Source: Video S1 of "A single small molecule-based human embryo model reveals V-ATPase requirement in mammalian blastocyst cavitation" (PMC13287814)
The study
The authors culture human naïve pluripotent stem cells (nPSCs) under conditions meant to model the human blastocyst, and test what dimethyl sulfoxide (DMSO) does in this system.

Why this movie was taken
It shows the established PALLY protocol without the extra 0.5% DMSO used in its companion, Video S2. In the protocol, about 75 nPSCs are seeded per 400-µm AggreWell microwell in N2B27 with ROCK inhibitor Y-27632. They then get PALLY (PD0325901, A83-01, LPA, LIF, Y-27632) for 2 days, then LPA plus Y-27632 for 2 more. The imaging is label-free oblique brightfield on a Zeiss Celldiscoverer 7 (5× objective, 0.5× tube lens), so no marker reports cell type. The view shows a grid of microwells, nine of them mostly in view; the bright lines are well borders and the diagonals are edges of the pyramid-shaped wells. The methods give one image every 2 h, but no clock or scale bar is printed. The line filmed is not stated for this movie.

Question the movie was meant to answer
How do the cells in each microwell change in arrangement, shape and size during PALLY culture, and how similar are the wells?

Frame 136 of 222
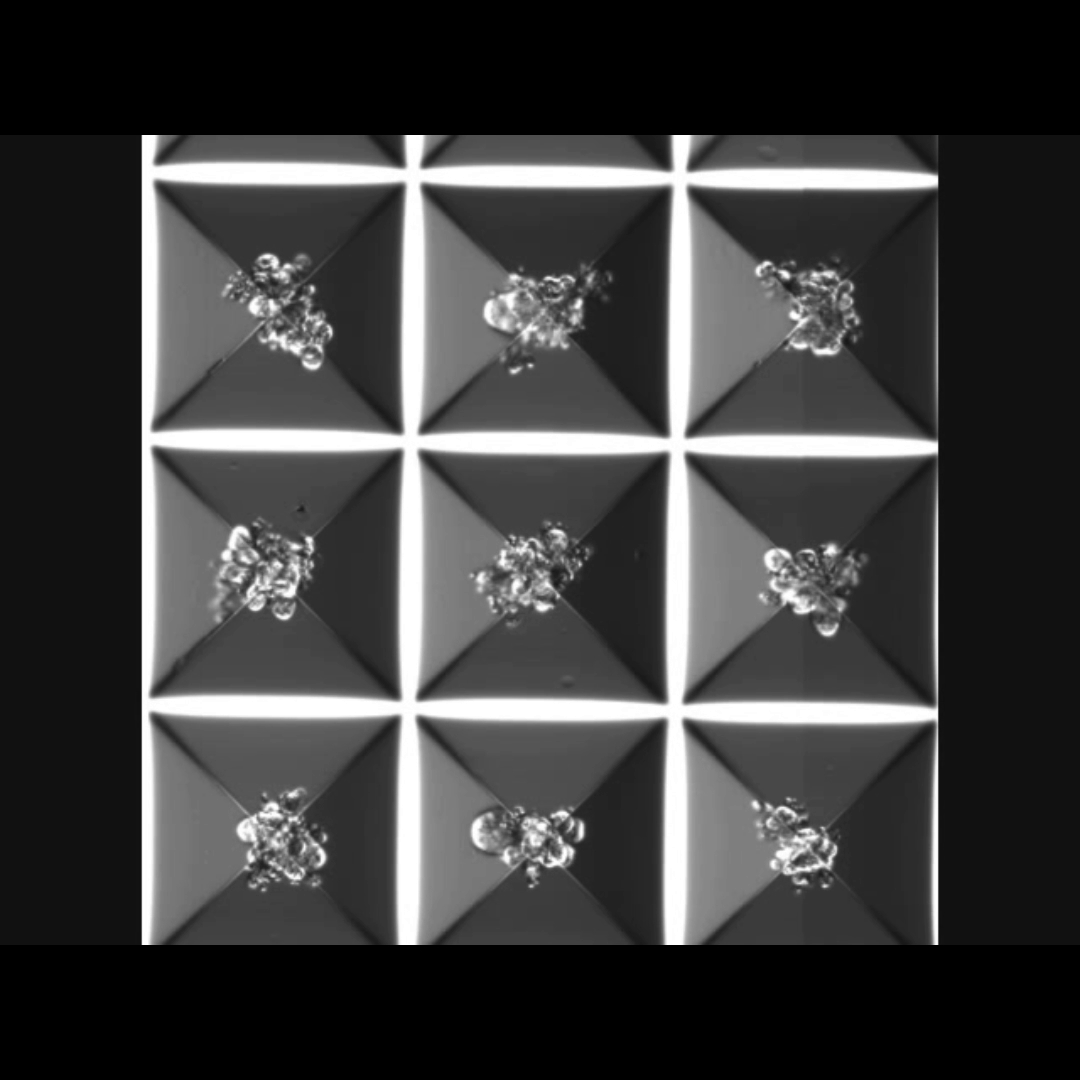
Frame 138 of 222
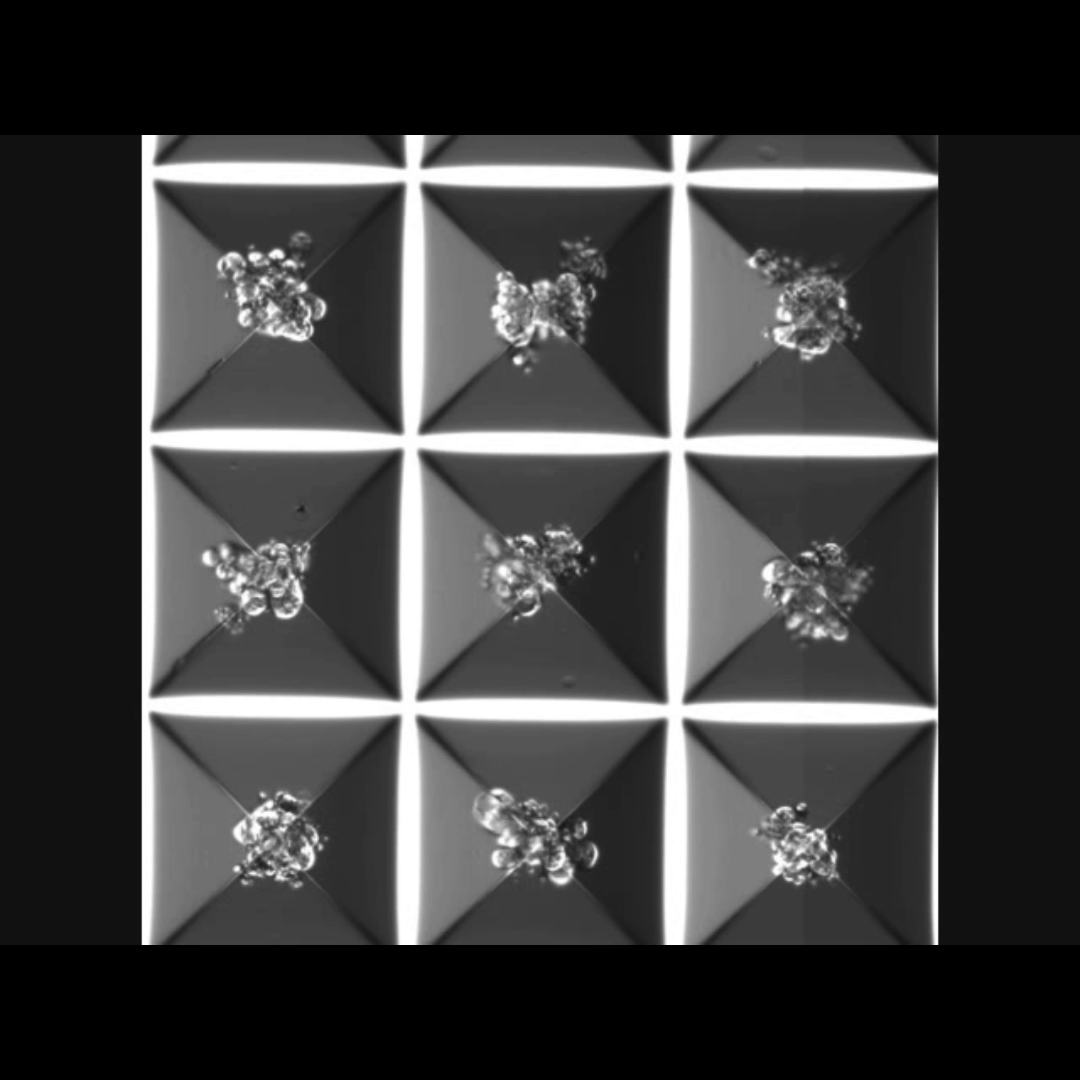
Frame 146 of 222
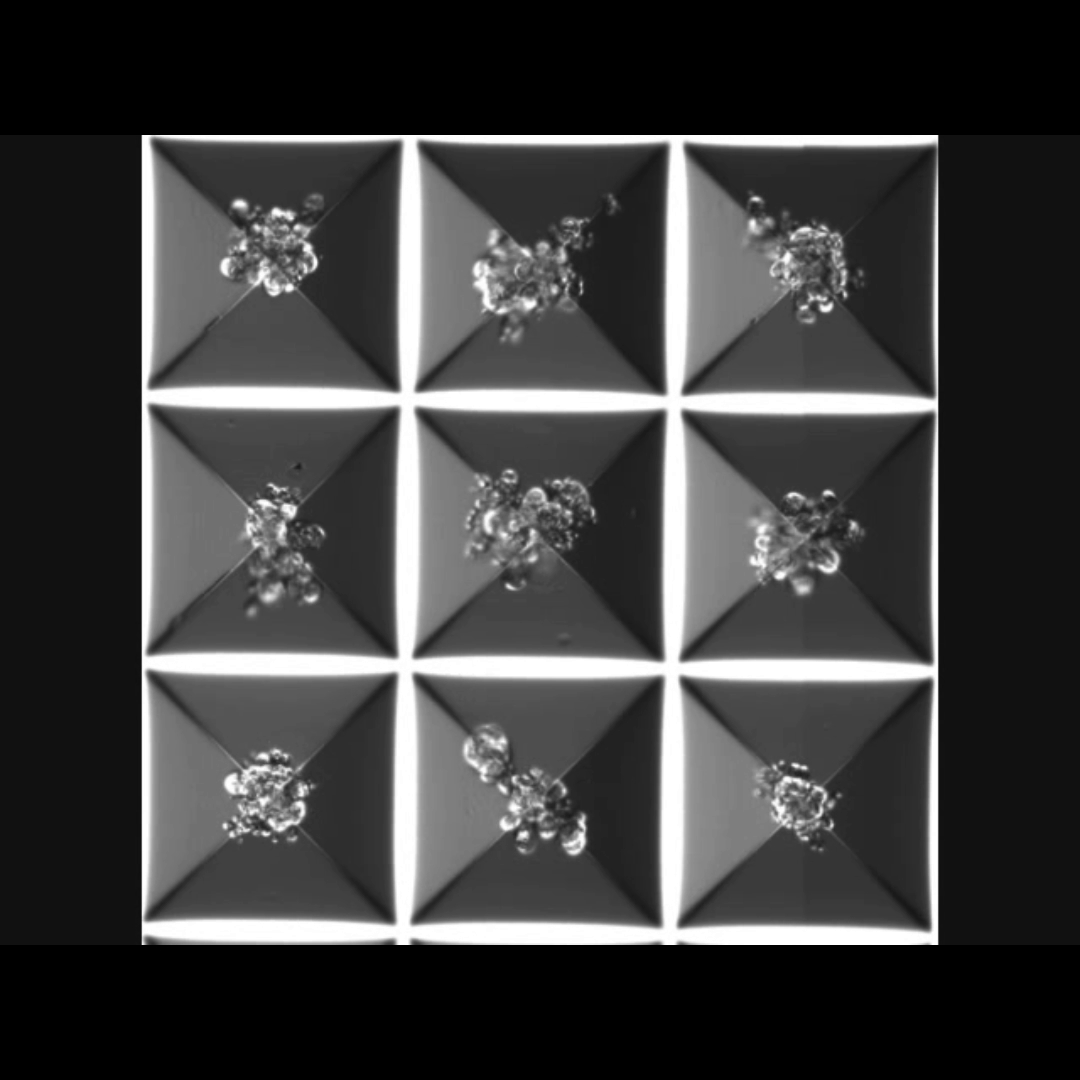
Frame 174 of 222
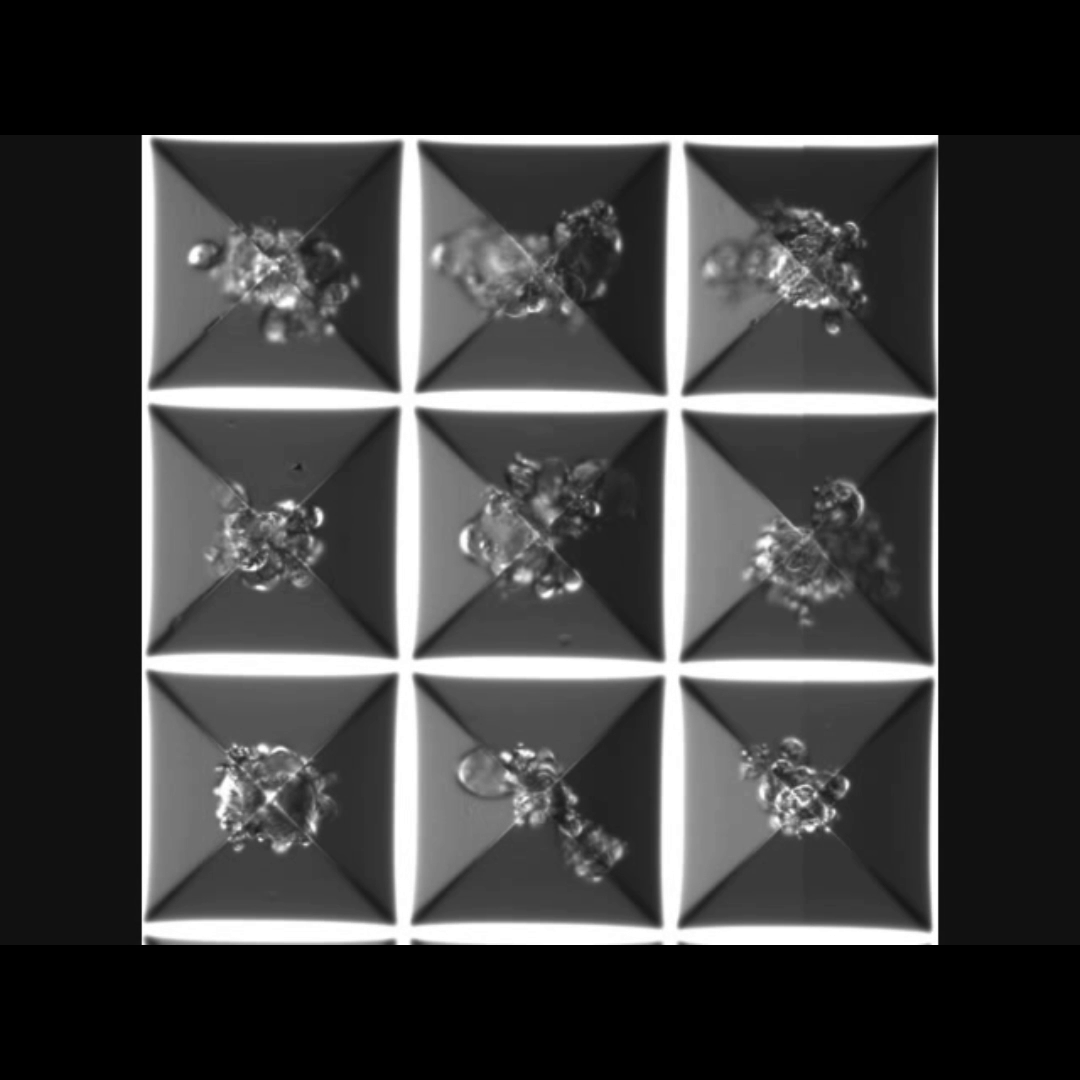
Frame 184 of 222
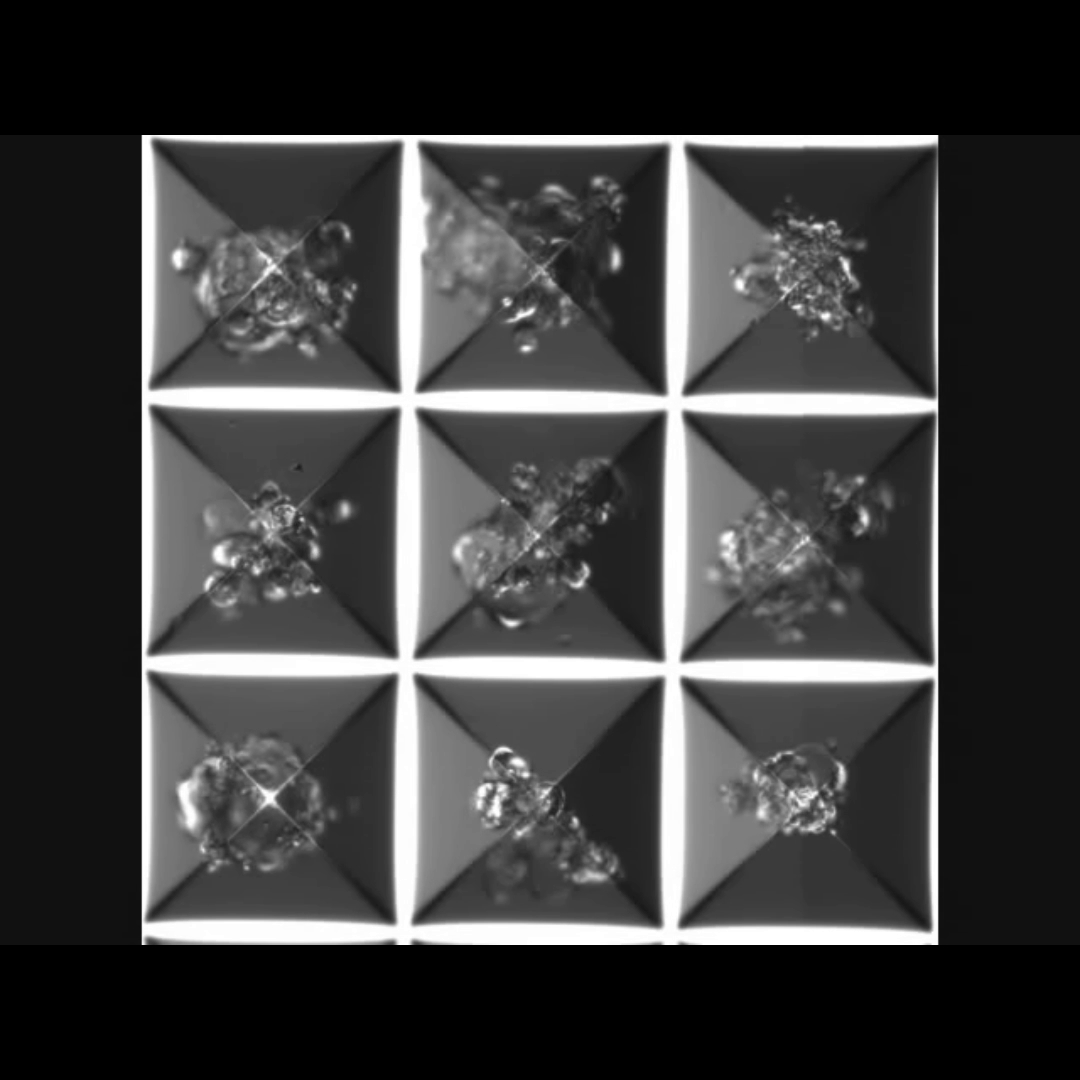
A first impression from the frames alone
The first aggregate to form a vesicle does not make a dominant cavity; wells that stay solid-looking longer do. The lower-middle aggregate shows the earliest persistent smooth lobe (about frames 114-146), which becomes a clear thin-walled sphere by frame 174, yet it ends as a cluster of lobes with an upslope arm. The lower-right and lower-left aggregates stay compact and solid-looking until about frames 174-190, then form the two clearest single cavities. Pumping that starts in one sealed patch before the whole surface is continuous could bud off a side vesicle and prevent a shared lumen (inference). The order of sealing and pumping may matter more than how early pumping starts. Only a few wells support this, and the middle-right well, ragged for a long time, still gains a large cavity.

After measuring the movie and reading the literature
Early side bubble does not reliably predict cavity fate
One of nine human embryo-model aggregates grew an early side bubble and ended as many small bubbles, but across the nine wells early bubbling did not reliably go with failure to form one big cavity, and nine wells are too few to rule a weak link in or out.

The tests this idea needs most could not be run: there is no 3D view, no marker for junctions or pumping, and no second field. Video S2, labelled PALLY+0.5% DMSO, is the same footage as S1: all 47 distinct images match at correlation 0.978 or above, against at most 0.91 between neighbours. The condition filmed is therefore uncertain, and the pair cannot compare treatments.

The central image is real, in one of nine wells. The lower-middle aggregate, compact at first, carries a smooth lobe from about frame 117, a clear thin-walled sphere by 174, none at 179-189, one again at 198-203. It ends as a cluster of lobes. The lower-left and lower-right wells each end with one large cavity.

The contrast is weaker than stated. The lower-left cavity is visible at 169-174, level with the lower-middle well's clear sphere. Lower-middle leads only if an opaque lobe counts; by transparency the central well leads. Appearance also changes between 184 and 189.

Scored by eye and unblinded, three of nine wells end with many vesicles. They were earlier in 12 of 18 pairs by lobes and 10 of 18 by transparency, where 9 is chance; p is 0.25 and 0.39. A strict rule would have given 0.012. Against my reading, two of those three wells are the earliest of all, and dropping the third, middle-left, gives p 0.036 (0.107 by transparency). The negative result thus rests heavily on one well, whose first thin-walled vesicle came last. A second exception is upper-middle: two large lobes at 165-198, one large outline by 203-222. Whether those lobes joined is inferred. Size and compactness did not separate outcomes, though segmentation was poor late.

The best account is ordinary: several lobes form at different times and only some aggregates end with one. Coalescence of multiple cavities was reported for the original PALLY blastoids, the nearest paper I opened; multiple cavities are a known poor outcome, and the source paper excludes such structures. Leakiness and pressure are known to set lumen shape in pancreatic organoids. Fig. S3, which shows this experiment, and Figs 2 and S4-S6 plot neither onset nor lumen number per well. What remains new is small: a possible link between an early necked lobe and a many-vesicle end, in one field, unproven. Any follow-up needs the correct companion movie and 3D lumen tracing in many wells.

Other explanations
1. The reader's rule (early pumping in one sealed patch buds a side vesicle and prevents a shared lumen): about 10%. For: the two earliest of nine wells both end with many vesicles; LM's lobe sits on a narrow neck at f145-150; p=0.036 if ML is dropped (chosen after the fact). Against: 12 of 18 pairs only, p=0.25-0.39 with all nine; ML late yet multi; UM two early lobes yet one outline. Sealing and pumping not measured.
2. Aggregate size or shape sets cavity number: about 10% as main cause here. For: a PALLY protocol paper says too-large aggregates give multiple cavities. Against: LM is second-smallest of nine at f64-121, the largest at f64-102 (UR) ends with a large cavity, group area p 0.27-0.94. Projected area is a crude proxy and n=9 is weak.
3. Optics and scoring: contributes to apparent timing, not exclusive. Focus or appearance changes at f184-189; opaque cores can hide lumens. LL and LR domes are already visible before the change.
4. Collapse and refill, rupture or rotation of LM's vesicle: compatible with the main account; too sparse to separate.
5. A separate cyst or debris stuck to the aggregate: about 10%; no marker.

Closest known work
Nearest: PMC8791832 (passages opened), human PALLY blastoids, cavity forms by apparent coalescence of multiple fluid-filled cavities. Same system and process; does not, in the passages read, relate first-vesicle time to failure. What is left as new is only an unproven link between an early necked lobe and a many-vesicle end.
PMC7617227 (opened): too-large aggregates give multiple cavities; same outcome, different cause. PMC12238380 (opened): lumen number rises then falls to one in MDCK, pancreatic and epiblast spheres. PMC12807866 (opened): leaky epithelium and low pressure give complex lumens in pancreatic organoids; closest to the sealing idea, different tissue. PMC8445475 (opened): theory, biased pumping can position the final cavity. PMC12732673 (opened): classifies final blastoid images, in passages read no onset timing. PMC6912163 and PMC10656516: abstracts only.

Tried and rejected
Size and shape as predictors: no separation, poor segmentation late. Automated lobe fitting: usable only for LM f117-150 and f174; LL, LR and later LM series discarded. Replication in S2: same footage. S6: 2D. Matching Fig. S3c wells to the movie to settle the condition: no match made by eye. Robustness of the rank test: robust to scoring jitter, fragile to removal of ML.

